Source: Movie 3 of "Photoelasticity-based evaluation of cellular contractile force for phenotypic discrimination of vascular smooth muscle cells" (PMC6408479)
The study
The authors culture vascular smooth muscle cells from pig aorta and image them with a birefringence microscope, without stain. They test whether optical retardation (the lag between two light rays passing through the cell at different speeds) can be used to assess a living cell's contractile force and phenotype.

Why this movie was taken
It belongs to a set in which contraction is altered with drugs; companion movies show a cell in plain medium (control) and a cell given calyculin A, used to induce contraction. Here one cell on a fibronectin-coated glass-bottom dish is given Y-27632 (20 µM in the methods), used to inhibit actomyosin contraction. Single panel, pseudo-colour retardation map after background subtraction; no colour key is in the frames, but the scale appears to run from dark blue (low) through cyan and yellow to red and white (high). Six frames, 10 min apart; the bar at the top fills from 0 to 50 min. White scale bar probably 30 µm (given for the matching figure, not for the movie).

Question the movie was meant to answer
Does the retardation of the cell, or its distribution, change over 50 min with Y-27632, and if so where and when?

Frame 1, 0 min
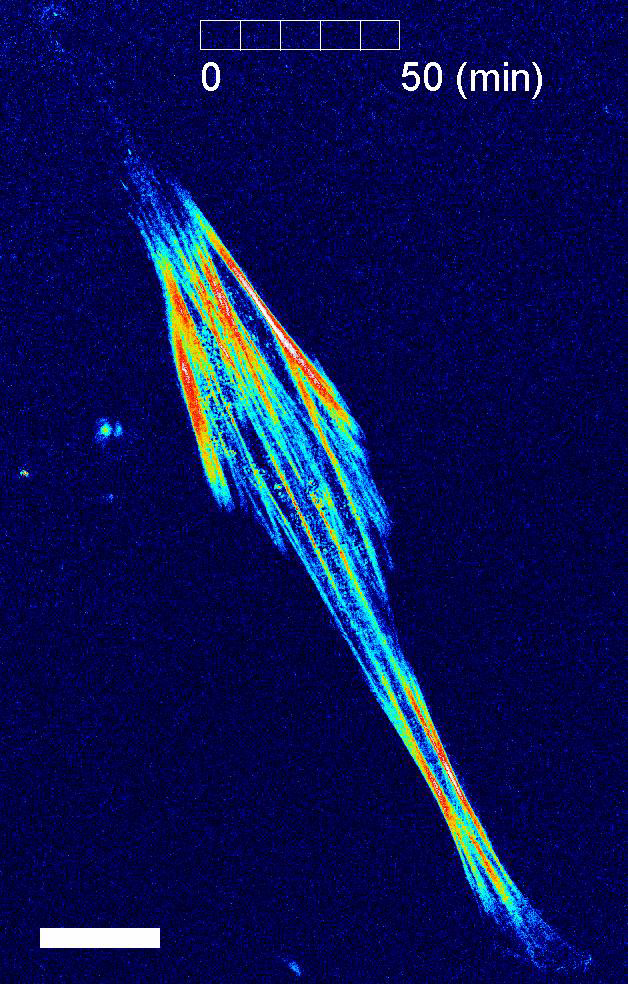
This vascular smooth muscle cell is spread and strongly polarised, holding itself taut against the fibronectin with stress fibres: bundles of aligned actin filaments cross-linked and pulled by myosin II, and in cultured cells generally anchored through integrins at focal adhesions. Without any stain, the ordered filaments themselves make the contrast. Retardation rises with how many filaments lie in the light path and how well they align, and, by the study's photoelastic reasoning, with the stress they carry, so one map cannot separate force from bundle mass.

Here the fibres run along the cell's long axis. Retardation is highest in one flank bundle of the broad body; the opposite flank bundle, an inner bundle near the broad end and the strands converging in the narrow tail read next highest. Several flank bundles end abruptly at the cell margin, probably at adhesions. Nearer the tail, the central body has thinner fibres and weakly retarding gaps with granules, perhaps organelles around the nucleus. Both tips fade into faint, poorly bundled cytoplasm; beyond the broad end a separate faint patch probably marks the edge of a thin process.

Y-27632 blocks ROCK, which normally keeps myosin light chain phosphorylated, largely by restraining its phosphatase, and stabilises actin through LIM kinase and cofilin. Inhibition should therefore relax and then dismantle these bundles. The frame does not show when drug was added, but the contractile array still looks intact, so it serves as the baseline.

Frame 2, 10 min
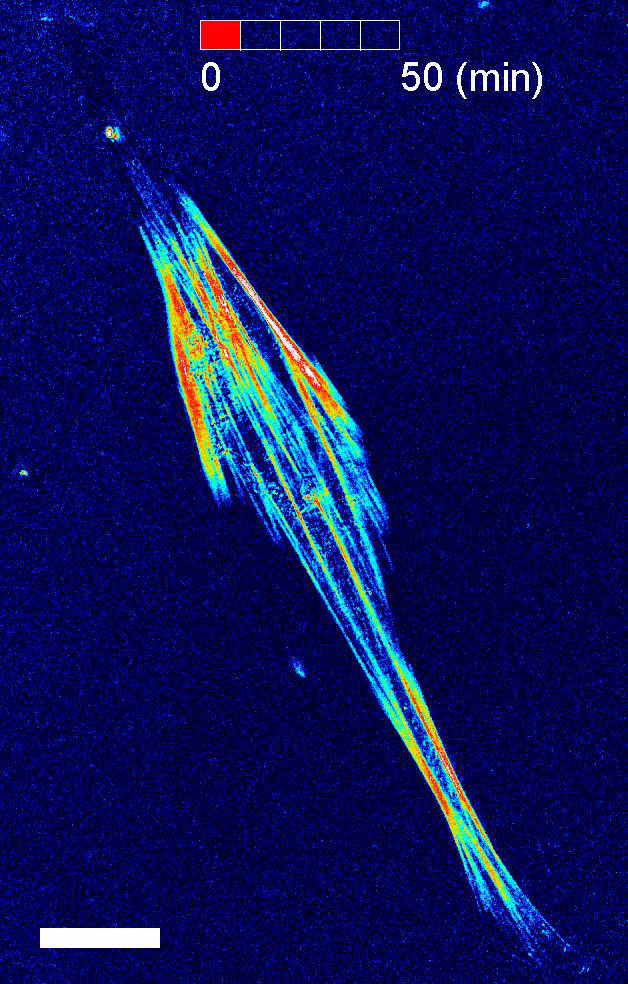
The cell still holds its contractile array under tension 10 min on. The thick flank bundles and the converging tail fibres keep nearly the same course, end points and high retardation, and the bundle along one flank even reads slightly higher near its middle. If ROCK is already inhibited, myosin activity and cross-linking that remain are probably enough to keep these bundles aligned. The drug may also have only just arrived, since the frames do not mark its addition.

What changes is finer. In the central body some weak fibres between the main bundles have thinned, so the gaps look cleaner, and granules have regrouped, with a retarding cluster now beside a central fibre, probably organelles moving around the nucleus. The faint cytoplasm at both tips is narrower and dimmer. This could be early loss of poorly bundled actin or ordinary protrusion turnover. In fibroblasts, central stress fibres depend more on ROCK than peripheral ones do, which would fit thinning that begins centrally, but one small step cannot establish it.

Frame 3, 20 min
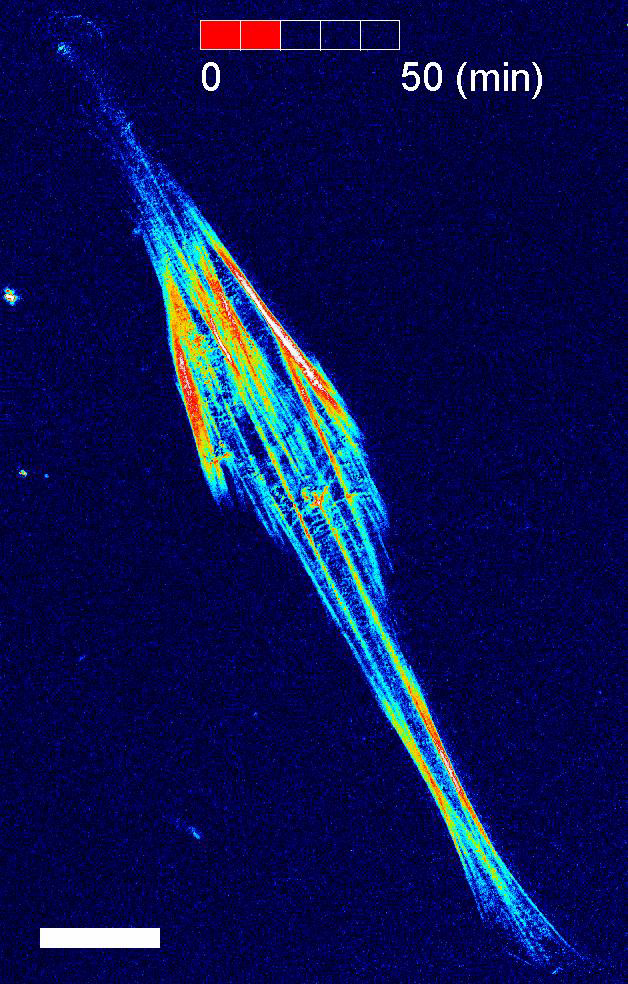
The cell has not yet relaxed overall at 20 min: its summed retardation is about what it was at the start, while individual bundles begin to lose tension or ordered filaments locally. The strongest flank bundle remains at the top of the scale along its middle, yet its end at the broad side has receded by roughly 4 µm. One tail strand and the fibres near its far end have also weakened, as has the upper part of the opposite flank bundle. A central fibre, by contrast, has gained a short bright stretch. Weakening that starts near bundle ends fits other cells, where Y-27632 disorganises the actin at focal adhesions before the adhesion proteins themselves leave (PMC3767655), but these frames show no adhesions.

At the broad end, the thin process now shows fine aligned strands running well beyond the last thick bundles toward a weak arc, probably its edge. This is new order in an existing process rather than new spreading: faint edge signal already lay about as far out at 0 and 10 min, and at 10 min the process showed as a track slightly darker than the background. The strands' return also means the dimmer tip at 10 min was not the start of steady actin loss. Transient actin alignment or a change in focus or background could each explain it.

Granular clusters in the central body look more distinct, probably regrouped organelles rather than contractile structures.

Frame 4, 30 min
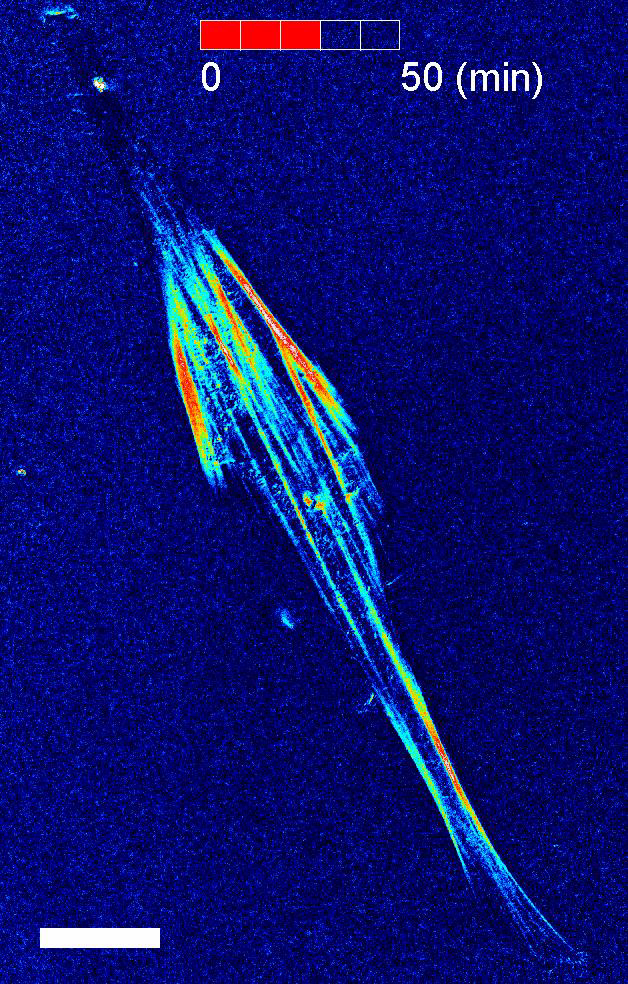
The cell is now losing ordered actin, tension or both across most of its length, the first broad weakening in this movie and what ROCK inhibition would predict. Summed retardation has fallen by about two fifths since 20 min. The peak retardation along one flank bundle has shrunk, the opposite flank bundle and the inner bundle near the broad end read lower, and one tail strand has thinned sharply. Some short fibres that ended at the margin of the body have disappeared, and the fan of strands at the tail tip is sparse. The background has risen, which exaggerates the loss in faint areas, but the strong bundles dropped despite it.

The thick bundles remain straight, but their ends do not all hold. The strongest flank bundle's end at the broad side has receded by a further 4 to 8 µm, the opposite flank bundle has shortened at its tail-side end, and strong tail signal stops well short of where it did. Adhesions may be sliding or coming apart, or terminal filaments may be lost while adhesions remain. The cell as a whole stays elongated, so it has not detached.

The ordered strands in the broad-end process have gone, so the alignment seen at 20 min was brief. The process itself is still there, as a track darker than the background ending in an arc that has brightened in place, perhaps a folded or ruffled edge. A few hair-like processes have appeared beside the neck of the tail, possibly retraction fibres or filopodia.

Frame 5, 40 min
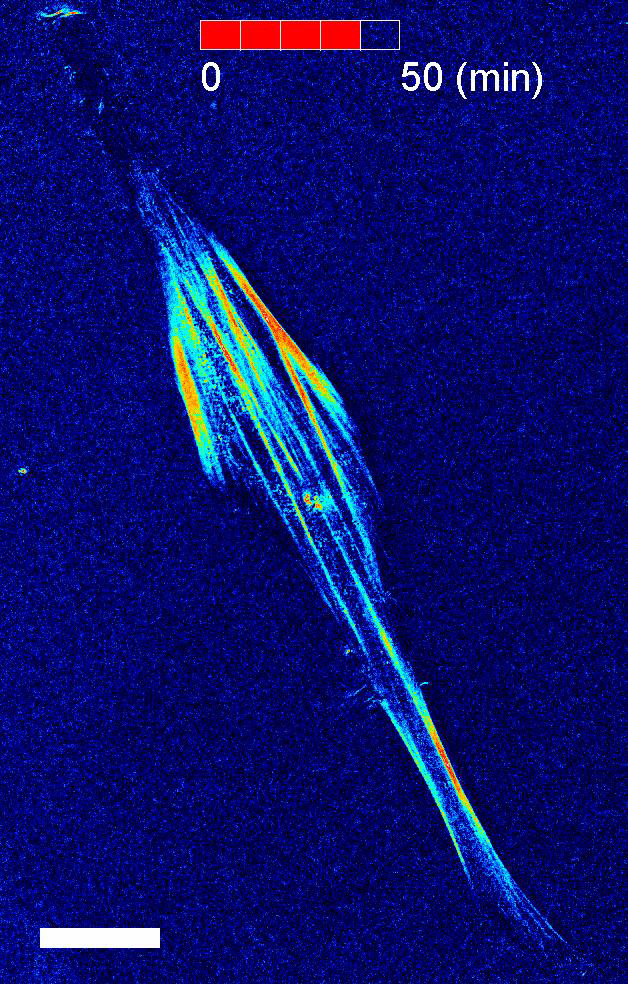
The cell keeps losing tension or ordered actin in its strongest bundles, and the loss is now slower. The flank bundle that held the highest retardation has lost its narrow peak and reads lower and more diffuse along its middle, as if its filaments were less tightly packed or aligned, though a small focus change could also broaden it. The opposite flank bundle has dropped another step. Both still run nearly straight, and their ends have shifted less than in the previous interval, so the remaining anchorage is probably holding for now.

Weakening is not uniform. One tail strand, already thin, now has a gap where it leaves the body, and the fan at the tail tip is fainter, suggesting a further loss of terminal filaments. Yet a short central fibre beside the granular cluster has brightened and a thin neighbour looks more continuous, perhaps from local realignment or load shifting between fibres. This weakens my earlier idea that thin fibres simply go first.

Fine hair-like processes still flank the neck of the tail, at changed positions, so they move or turn over within 10 min. At the broad end, the arc beyond the dark track has brightened again without moving outward, so that edge becomes more retarding while the process behind it regains no ordered strands.

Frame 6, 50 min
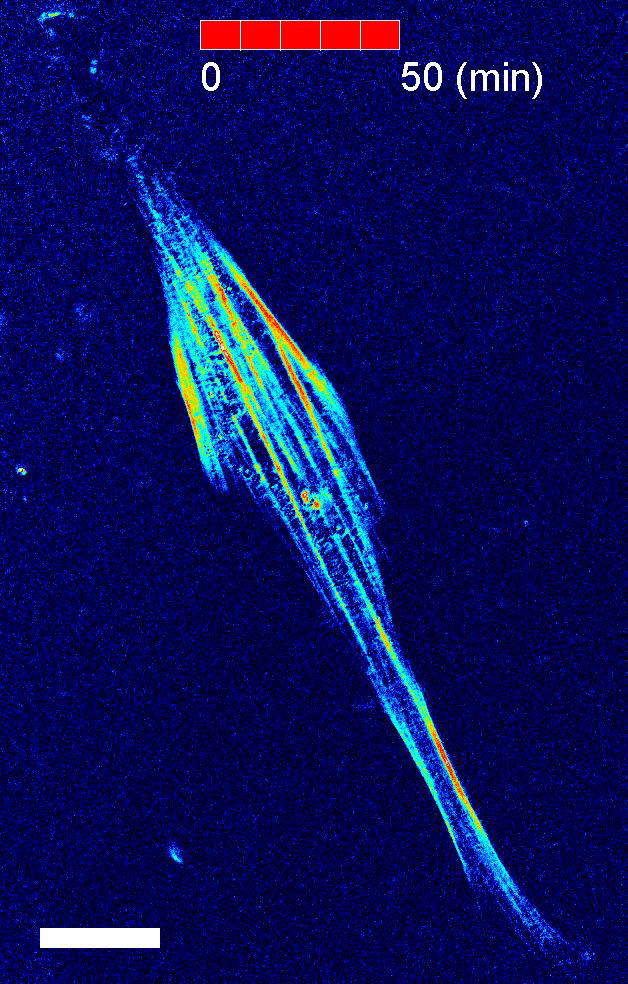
The cell ends the 50 min partly relaxed rather than collapsed, and the broad loss has stopped. The flank bundle that once held the highest retardation barely changes from 40 min. Only the opposite flank bundle clearly loses more tension or ordered filaments, its high retardation narrowed to a strip along the outer margin. Both keep nearly the ends they had 10 min ago. One central fibre instead has regained retardation and now matches or slightly exceeds the flanks as the body's strongest peak, and the main tail bundle persists. Load may be shifting inward, or filaments packing locally. Either way, central fibres were not preferentially lost here, contrary to my early suggestion.

Summed retardation has risen a little as the background falls and texture sharpens, so part of that rise is probably better imaging rather than renewed contraction. Between the fibres, the cytoplasm looks more granular and net-like, perhaps as organelles fill space between loosened bundles, though sharper focus could reveal the same texture. The hair-like processes at the neck have nearly vanished, so they were short-lived or left focus. Both tips hold patchy, poorly aligned signal, and the bright arc at the end of the broad process remains.

This fits partial ROCK inhibition, but this movie alone cannot exclude spontaneous remodelling.

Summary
This vascular smooth muscle cell pulls against fibronectin through actomyosin stress fibres. Their ordered filaments retard light according to bundle thickness, alignment and, by the study's reasoning, stress. Y-27632 blocks ROCK, which normally sustains myosin phosphorylation and stabilises actin.

At 0 and 10 min the array was strong: thick bundles along both flanks, an inner bundle near the broad end, thinner central fibres and two main strands converging in the tail. At 20 min the total was unchanged, but one bundle end had begun to recede and one tail strand had weakened. By 30 min the loss was broad: the flank peaks had shrunk, the weaker tail strand had thinned sharply and short marginal fibres had gone. The flanks fell again by 40 min and then nearly levelled off, while one thin central fibre kept its retardation and the main tail strand persisted.

Bundle ends did not all hold. The strongest flank bundle's end at the broad side receded by roughly 8 to 11 µm between 10 and 30 min, if the scale bar is 30 µm, and strong tail signal ended further from the tip. The cell stayed elongated and its thin process at the broad end stayed out, so it partly relaxed without rounding up.

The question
Yes: both retardation and its distribution change. Read from the colour map, summed retardation stays within about a tenth of the start to 20 min, falls to about 0.6 at 30 min and 0.55 at 40 min, and reads about 0.7 at 50 min. Loss is greatest in one tail strand, followed by the flanks, the inner bundle near the broad end, the far tail and the short marginal fibres. The thin central fibre, the branch beside the strongest flank and the main tail strand decline less, so the pattern becomes less dominated by the flanks.

The companion cells support a drug effect without proving it. The cell in plain medium also dips at 30 and 40 min, when its background rises, but only to about 0.8, and recovers to about 0.9; the calyculin A cell instead gains retardation, by about a third. Part of the 30 to 40 min trough here may therefore be imaging or ordinary fluctuation, but the size of the loss and the lasting drop in the flanks exceed the control. There is one cell per condition, drug addition is unmarked, and retardation cannot separate lower tension from lost or misaligned filaments.

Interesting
First, bundle ends recede, starting before the total falls. In other cells Y-27632 disorders the actin at focal adhesions within 3 min, and adhesion proteins then leave with time constants of about 7 to 28 min (PMC3767655), so loss of terminal filaments or of adhesions are both plausible here. I am fairly sure of the recession but not of its cause; imaging paxillin and actin alongside retardation would test it.

Second, neighbouring fibres diverge: one tail strand fades while its partner persists, and a thin central fibre stays strong as the flanks decline. In fibroblasts, central fibres depend on Rho-kinase and peripheral ones more on myosin light chain kinase (PMC5694213), so this cell shows roughly the opposite pattern. Load may transfer, or bundles may differ in kinases or cross-linkers. I have moderate confidence in the pattern, low in the mechanism. Laser-cutting single fibres, traction microscopy and labelled phospho-myosin would help.

Third, the thin process at the broad end shows aligned strands only at 20 min. At 10 min and from 30 min on it is largely a track slightly darker than the background, perhaps because its weak retardation cancels some of the background's. Its edge brightens in place from 30 min. Ruffling, folding or a focus change could each do this, so confidence is low. Hair-like processes beside the tail neck at 30 and 40 min, nearly gone by 50, are similarly uncertain: retraction fibres, filopodia or structures leaving focus. Faster imaging at several focal depths with membrane and actin labels, with vehicle controls, would distinguish these.

